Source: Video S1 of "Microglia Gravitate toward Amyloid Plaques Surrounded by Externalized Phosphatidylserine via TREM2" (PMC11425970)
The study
The authors make microglia, neurons and brain organoids from human induced pluripotent stem cells (iPSCs), culture them alone or together, and use live imaging to study how microglia respond to beta-amyloid and to phosphatidylserine, and what the receptor TREM2 does in this.

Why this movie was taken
It is a functional check of the iPSC-derived microglia. The title card reads "iPSC-derived microglial arm and bead uptake analysis". Microglia on a Matrigel-coated plate were given Fluoresbrite YG microspheres (green fluorescent beads) pre-coated (opsonized) with serum. No amyloid or phosphatidylserine is described for this assay. The green spots should be the beads; no separate microglial dye is mentioned. It is 2D long-term time-lapse on an Image ExFluorer system. The printed label gives an interval of 5 min and a total length of 05:10:10 (the methods say 6 h). A scale bar is drawn, but its length is not given. The exact iPSC line, and whether the file holds more than one clip or replays, are not stated.

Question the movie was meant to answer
How do these microglia and their processes behave around the beads over several hours, and do the cells take beads up?

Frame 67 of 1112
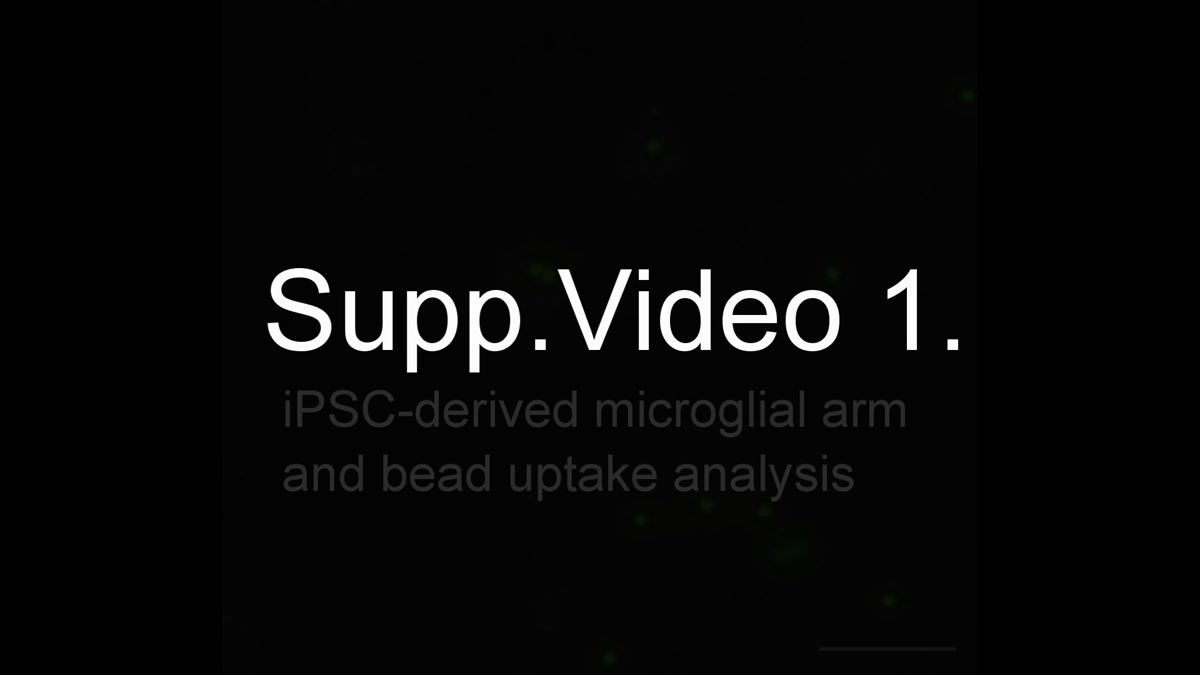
Microglia are the brain's resident phagocytes, and here human ones made from iPSCs sit on Matrigel, without neurons, and are offered serum-coated fluorescent microspheres. Microglia extend actin-driven processes, the "arms" of the title, that probe their surroundings. In phagocytes generally, IgG and complement fragments that serum deposits on a particle engage Fc and complement receptors. Signalling through Syk and Rho-family GTPases then drives actin to push membrane around the particle, closing it into a phagosome that is carried inward and acidified. Polystyrene cannot be digested, so a swallowed bead should keep shining and travel with its cell, which makes it a lasting record of uptake. The assay therefore probes the general machinery of search, capture and engulfment; with no amyloid or phosphatidylserine described, it does not specifically test TREM2.

The culture is only fading in behind the title, so its state is mostly hidden. Roughly ten bead signals lie scattered, mostly singly, with one smeared patch that may be a small cluster or an out-of-focus bead. The unlabelled microglia cannot be made out, so I cannot say whether any bead is free, bound to a membrane or already inside a cell. Uptake will have to be judged from beads being drawn in and moving with a cell body.

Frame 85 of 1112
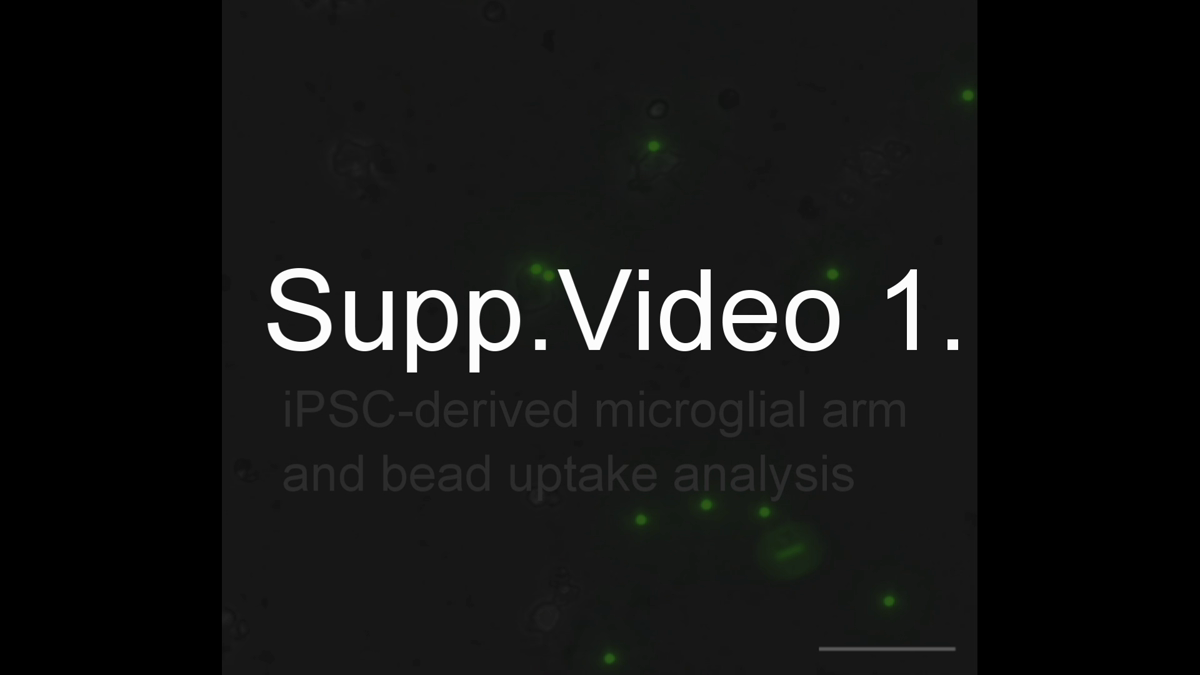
The microglia have not visibly acted yet. Every bead keeps its place, and the general brightening is only the fade-in, so it does not report uptake. What is new is that a few unlabelled cells now show faintly by transmitted light, as sparse, grainy or rounded bodies with no clear arms, though the dimness could hide thin processes.

One bead lies at the edge of a pale body, and a touching pair sits against a faint rounded outline. These cells may already have contacted beads, as serum opsonins would favour, but overlap in a flat projection cannot separate chance settling, receptor binding and engulfment. Most other beads have no obvious cell beside them, so microglia would probably have to reach or crawl to collect them.

The smeared patch I suggested might be a cluster now resolves into a short bar within a round haze, more likely an out-of-focus or drifting bead, though its identity is uncertain.

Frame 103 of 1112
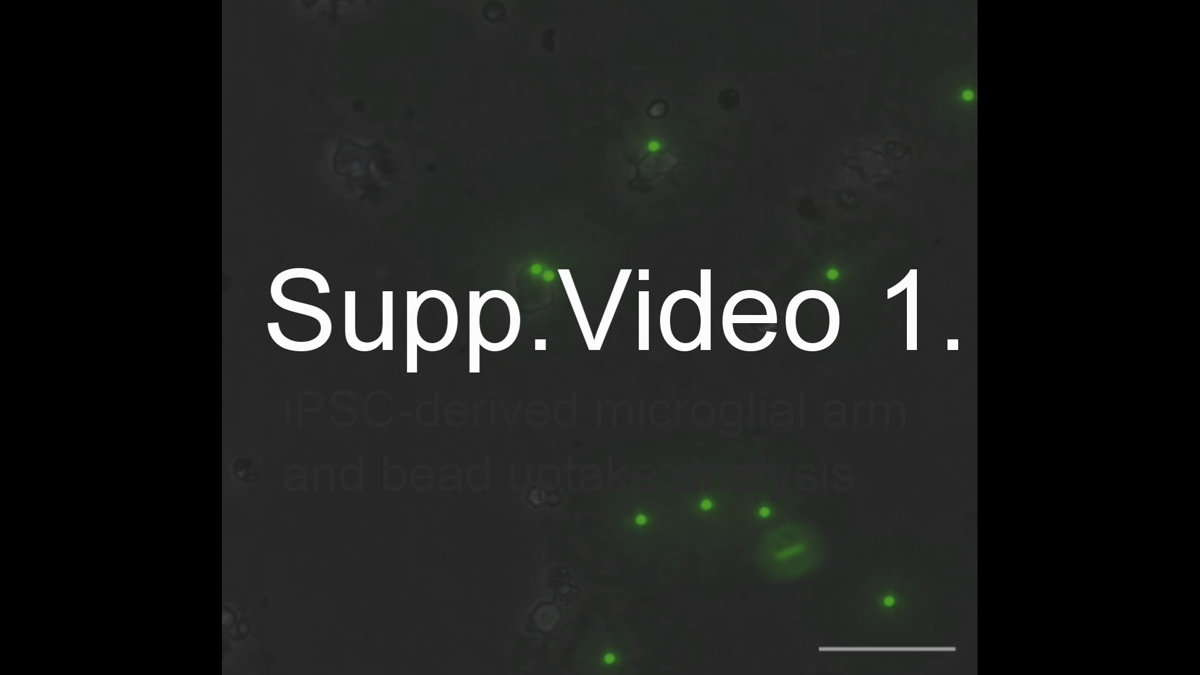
The microglia still show no movement or uptake: beads and cell outlines hold their places while the picture brightens, probably a fade over a held first image, so this stillness says nothing about how active the cells are.

The clearer view does refine their starting state. Several cells are not simply rounded, as I said earlier, but have uneven, lobed margins. Such edges would fit actin-driven ruffles or short protrusions on partly spread cells, although one still view cannot distinguish these from clumped or unhealthy cells. No long arm reaches a bead.

The bead beside the upper central cell lies at its margin, and the touching pair still borders a faint cell outline. These are the best candidates for early capture, where serum opsonins could hold a bead to surface receptors before engulfment, but binding is unproven. The row of beads lower in the field still has no obvious cell touching it.

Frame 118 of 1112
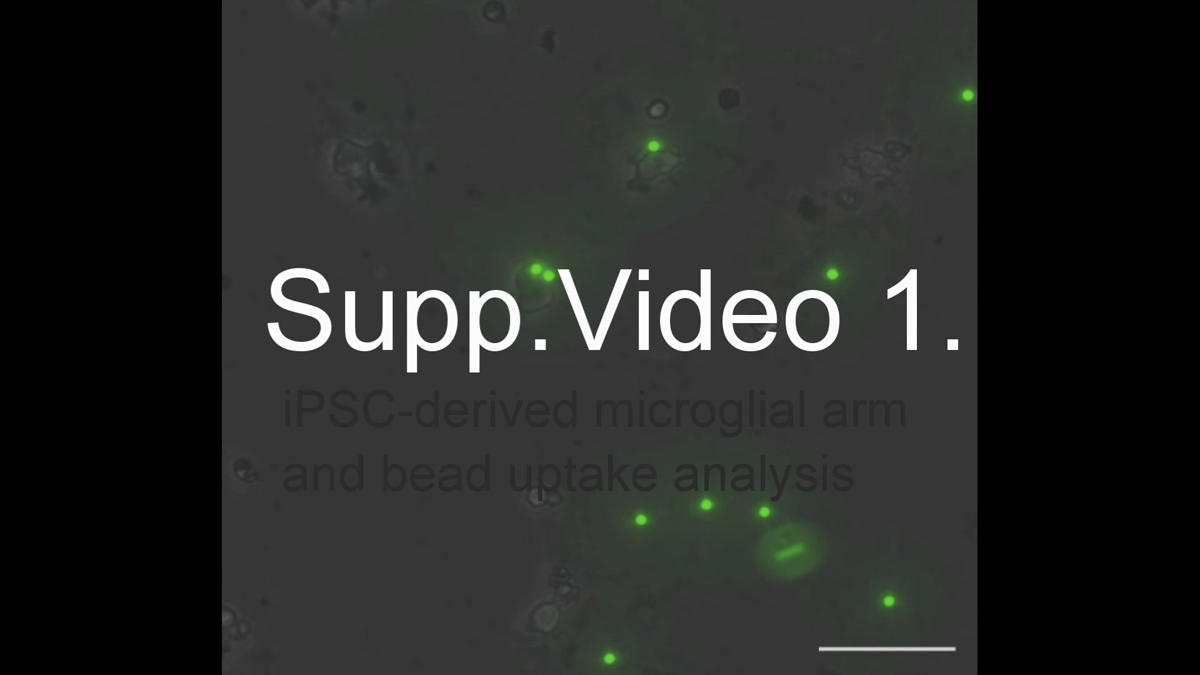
The microglia show no movement, arm extension or bead capture over this interval. Every bead and cell margin stays where it was while the whole picture brightens together, so this is most likely still the held opening image. It defines the starting state but does not tell us whether the cells are resting or active.

The candidate contacts are unchanged: one bead at the margin of the upper central cell, and the touching pair beside a faint cell. If serum opsonins have engaged receptors there, the test will be whether the membrane advances around the bead or the bead moves inward with its cell.

I earlier favoured an out-of-focus or drifting bead for the bar within a haze. Its fairly defined, cell-sized disc leaves room for another reading, such as a rounded, autofluorescent or dying cell or debris, so it should not be counted as uptake.

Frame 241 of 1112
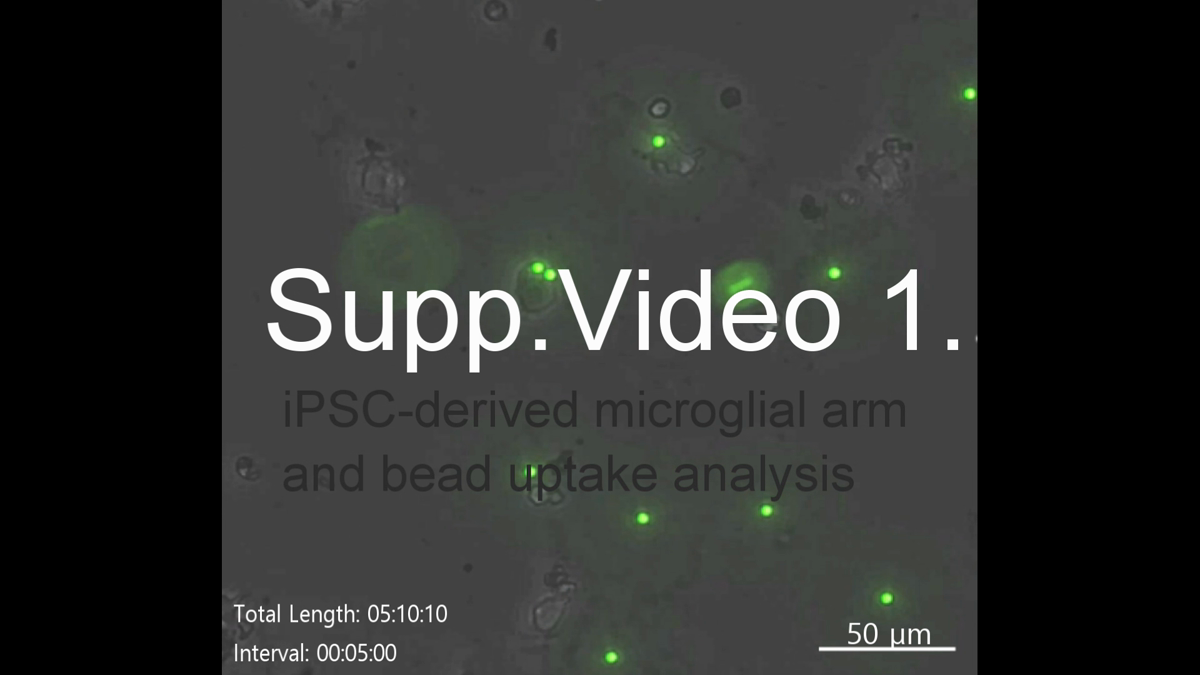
The microglia are now visibly active: the time-lapse has left its held first image, and cells remodel their edges while most beads stay put. The upper left cell has drawn its broad, ruffled outline into a more compact body and shifted by several micrometres, the upper right cell has also changed shape, and the lower cell has become narrower. Actin assembly at some margins and myosin-driven retraction at others probably underlie this.

The bead at the upper central cell has moved about 2 µm relative to its stationary neighbours while that cell's margin reshaped beside it. This suggests tethering, perhaps through opsonin receptors, but not yet engulfment. The middle bead of the lower row has gone, and a bead now lies beside a small cell tens of micrometres away. Whether it is the same bead, carried or drifting, is unclear.

The barred disc reappears about 100 µm away with the same bar orientation, and a fainter disc is present elsewhere, so out-of-focus floating beads fit better than my dying-cell suggestion.

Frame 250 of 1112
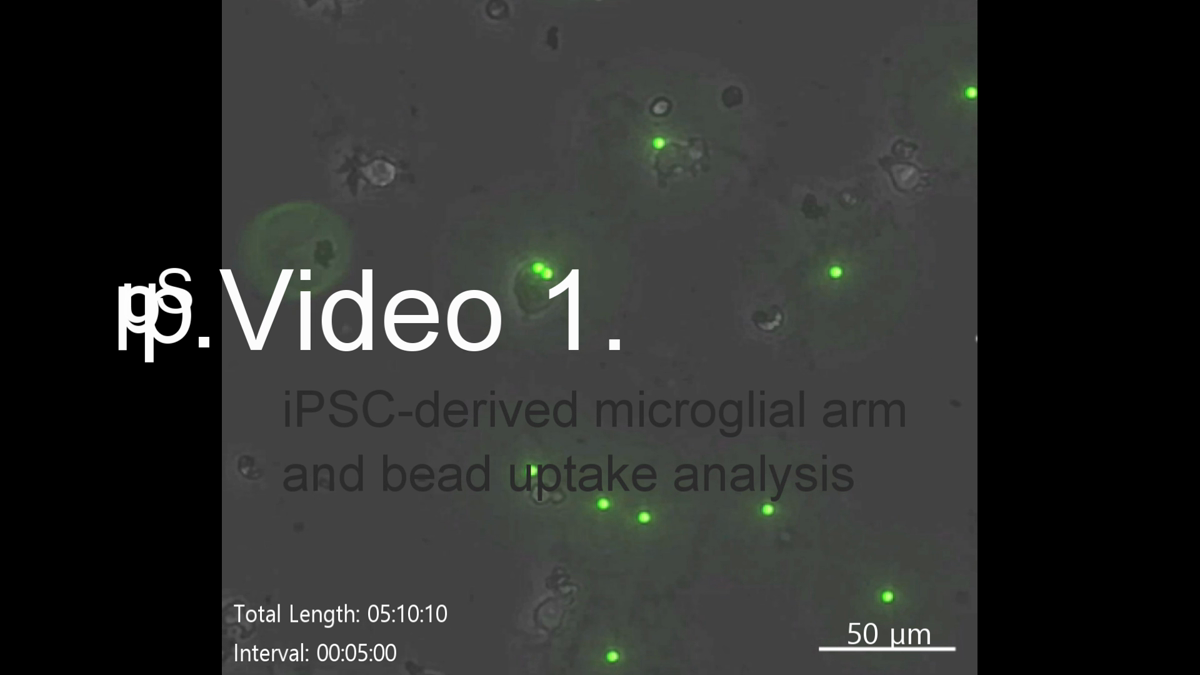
The microglia rework their surfaces within what appears to be a single 5-min step, then the image holds. The upper left cell rounds into a compact body with short, dark, spiky projections on one side, while the upper central cell spreads into a wider, lobed outline. The upper right cell also gains a more defined body and a protrusion. Such quick switching between spreading and contraction fits local actin assembly alternating with actomyosin contraction, although the dark spikes could include attached debris.

At the cell holding the touching pair, the outer bead shifts about 1.5 µm toward its partner, and the upper central bead moves about 1 µm toward its cell. This is consistent with membrane-bound beads being pulled, but both remain at the margin, so engulfment is not shown.

A bead appears in the lower row with no visible cell carrying it, as the barred disc vanishes. It probably settled from suspension, so drift may also explain the earlier bead relocation.

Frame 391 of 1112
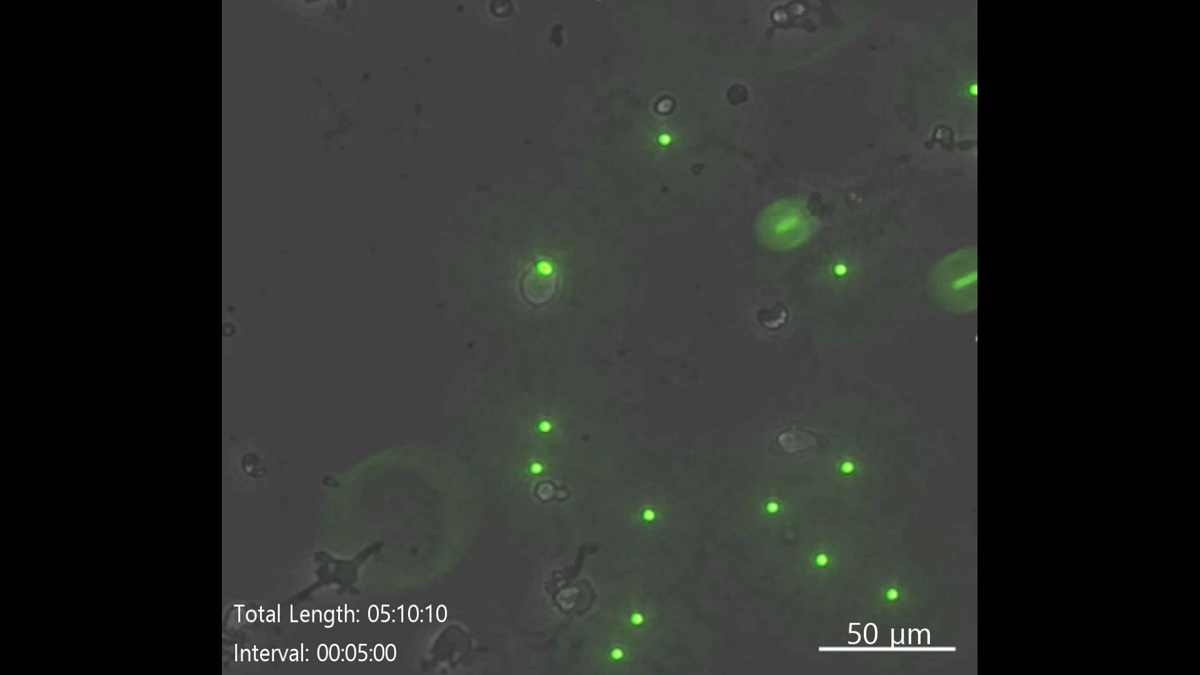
The microglia are searching and sampling more than they are collecting. Over about an hour, the upper central cell compacts, crawls roughly 15 µm farther from its bead, returns to lie against it, and is gone from the field in the next 5-min image. Its bead stays behind, shifting only with the common drift of the field, so it was not engulfed, and my earlier suggestion of tethering no longer holds. The upper left cell and a small neighbour also vanish between two images, with no crawling path; they probably detached, which suggests some cells adhere only weakly.

Another cell briefly touches a lower-row bead, and a cell is then seen about 25 µm away with the bead still in place. Contact alone is not committing these cells to uptake; perhaps too few opsonin receptors engaged, or the bead stuck more firmly to the Matrigel.

The cell with the touching pair is the exception: it keeps both beads as it shortens from a pear shape to a rounded body, and the beads come to overlap. This favours stable binding, possibly an early phagocytic cup, but the beads are still at its margin.

Long arms now appear: a dark branched body, probably a microglial cell, spans roughly 40 µm near the lower left, and the lower cell raises a thin process. New beads arrive without carriers; only a few stay, and most are seen in one or a few images, as expected for beads drifting in suspension.

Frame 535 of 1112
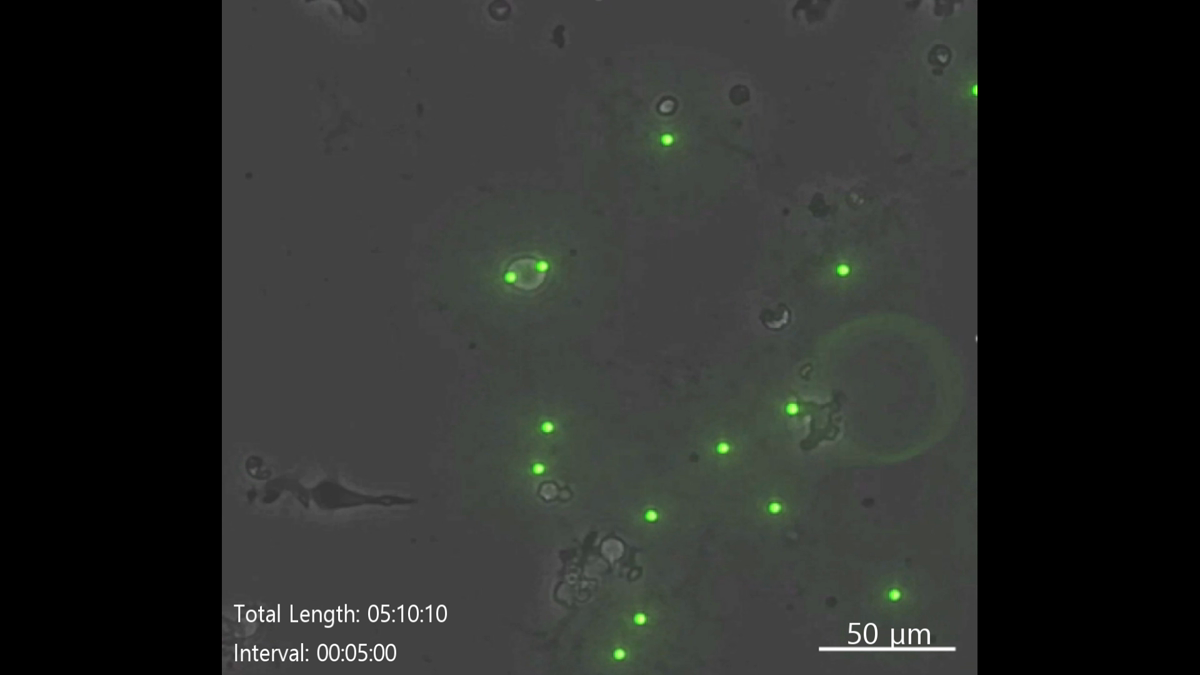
The microglia keep searching with long, short-lived arms, but only one cell clearly holds beads. That cell carries its pair around its rounded margin, then stretches into a lens with one bead at each end, about 12 µm apart. Separation rules out a single closed phagosome holding both, weakening the shared early cup I suggested. The beads are more likely bound separately and dragged by the moving membrane and actin cortex, though separate shallow phagosomes are possible.

A second microglia crawls up from below, brushes the branched cell, and settles on the lower cell, which hardly moves. From there the newcomer stretches up to about 50 µm, rounds up, stretches again and pulls back. Its broad dark edge comes close to a bead without moving it. The branched lower-left cell repeatedly rebuilds its arms and ends spindle-shaped, as expected if actin protrusion alternates with myosin contraction.

A ruffled cell appears beside a bead within one 5-min step, with no crawling path, so it probably settled from the medium. It covers the bead, then draws back beside it, and the bead shifts about 1 µm toward it, hinting at tethering. Two other beads vanish and two appear without visible carriers, so not all settled beads stay, and disappearance alone cannot count as uptake.

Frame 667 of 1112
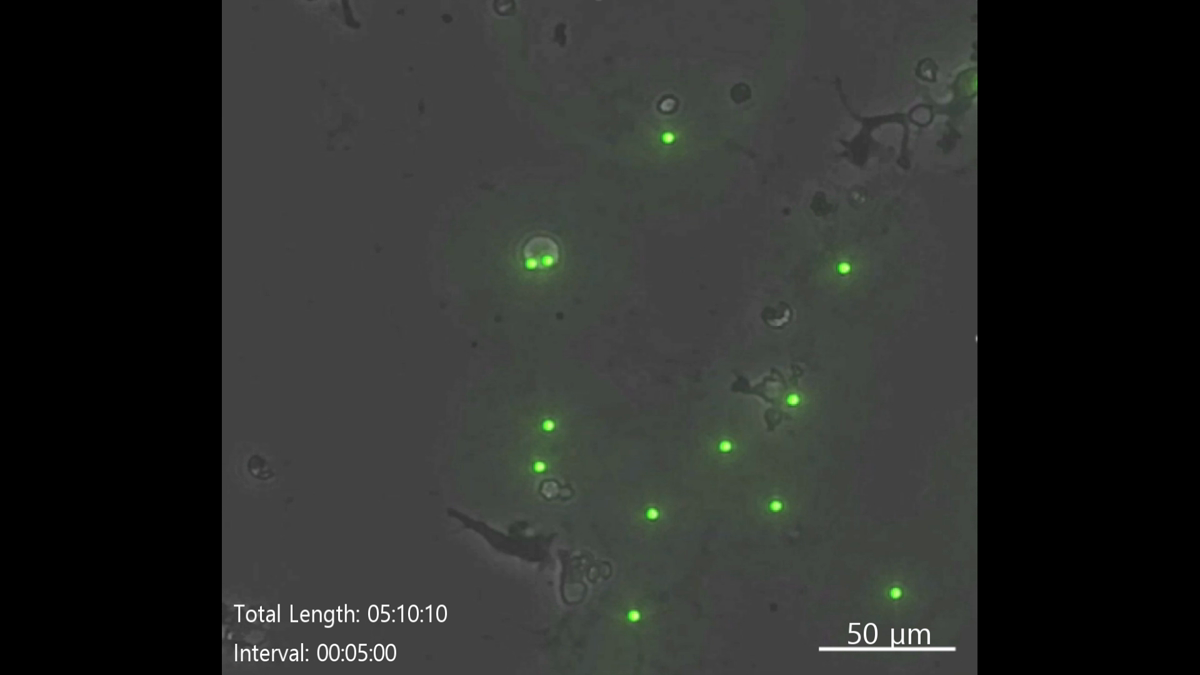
Microglia can hold and carry beads without any visible swallowing. The cell with the pair rounds up and shifts about 8 µm, carrying both beads, which gather from opposite ends to one side, mostly trailing its movement, about 6 µm apart. Rearward flow of the actin cortex, dragging receptor-bound beads, would explain this; shallow phagosomes remain possible.

The ruffled cell crawls from one side of its bead to the other, rounding up and respreading, and the bead stays at its margin with a net shift of about 3 µm. This strengthens the case for tethering, perhaps with the Matrigel pulling back.

The mobile cell perched on the lower cell touches one bead with an arm and withdraws without it. It then leaves its perch, spreads over the two lowest beads and crawls toward the field edge. One of these beads shifts about 6 µm, then about 10 µm, then about 10 µm back as the cell body passes from one side of it to the other, before both leave view. The second shifts about 3 µm and is left. Movement this large, while free beads stay put, makes capture of the first bead likelier than simple dislodging, though engulfment cannot be seen.

The spindle cell migrates roughly 60 µm to reach the lower cell, carrying no visible bead, while a newly arrived branched cell extends several arms at the upper right.

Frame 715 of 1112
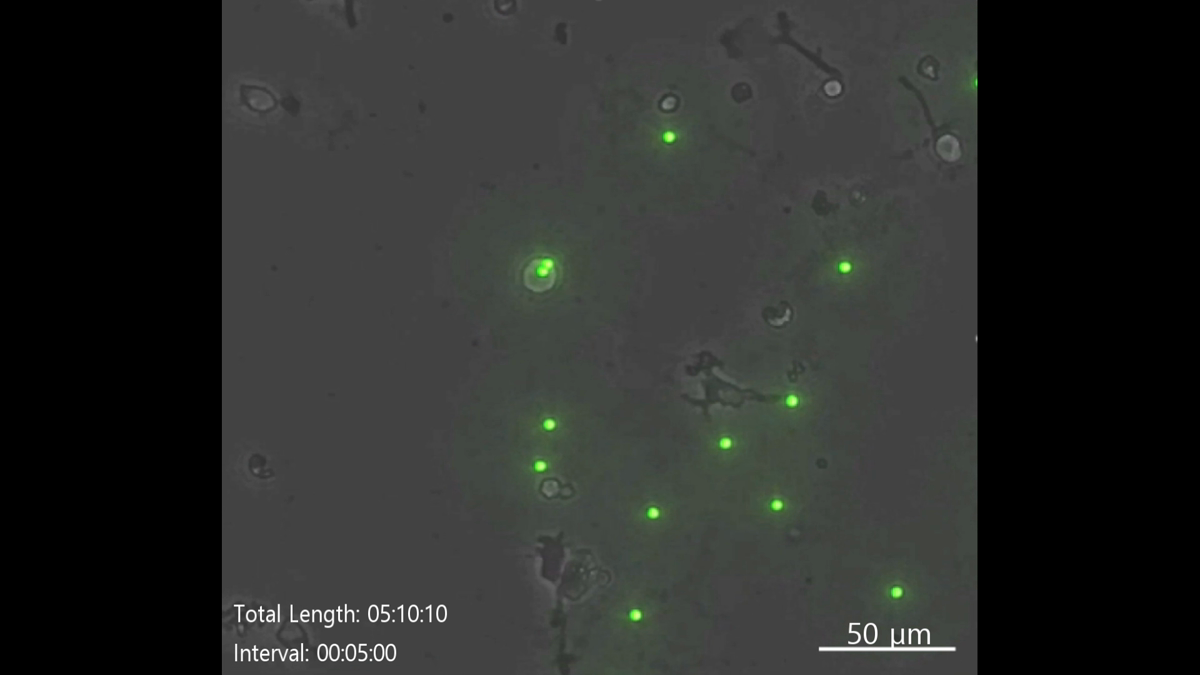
Microglia keep beads at their margins here but still do not clearly take new ones in. The ruffled cell crawls away from its bead and stretches out a thin tail that still reaches it about 20 µm behind. The bead barely moves, so the Matrigel probably holds it more strongly than the cell pulls; opsonin receptors may keep the tail attached, or the tail may only lie beside it.

The cell carrying the pair shifts about 8 µm back the way it came. The beads draw closer, cross its body in projection and end at the opposite edge, again trailing. This reversal supports cortical dragging, though the cell may instead have slid over lagging beads; neither path proves engulfment.

The spindle cell withdraws its long arm into a compact, lobed body beside the lower cell, and a thin process then runs away from that pair. At the upper right, arms extend before two rounded bodies appear, each with a process tens of micrometres long, so my single branched cell was probably two touching cells.

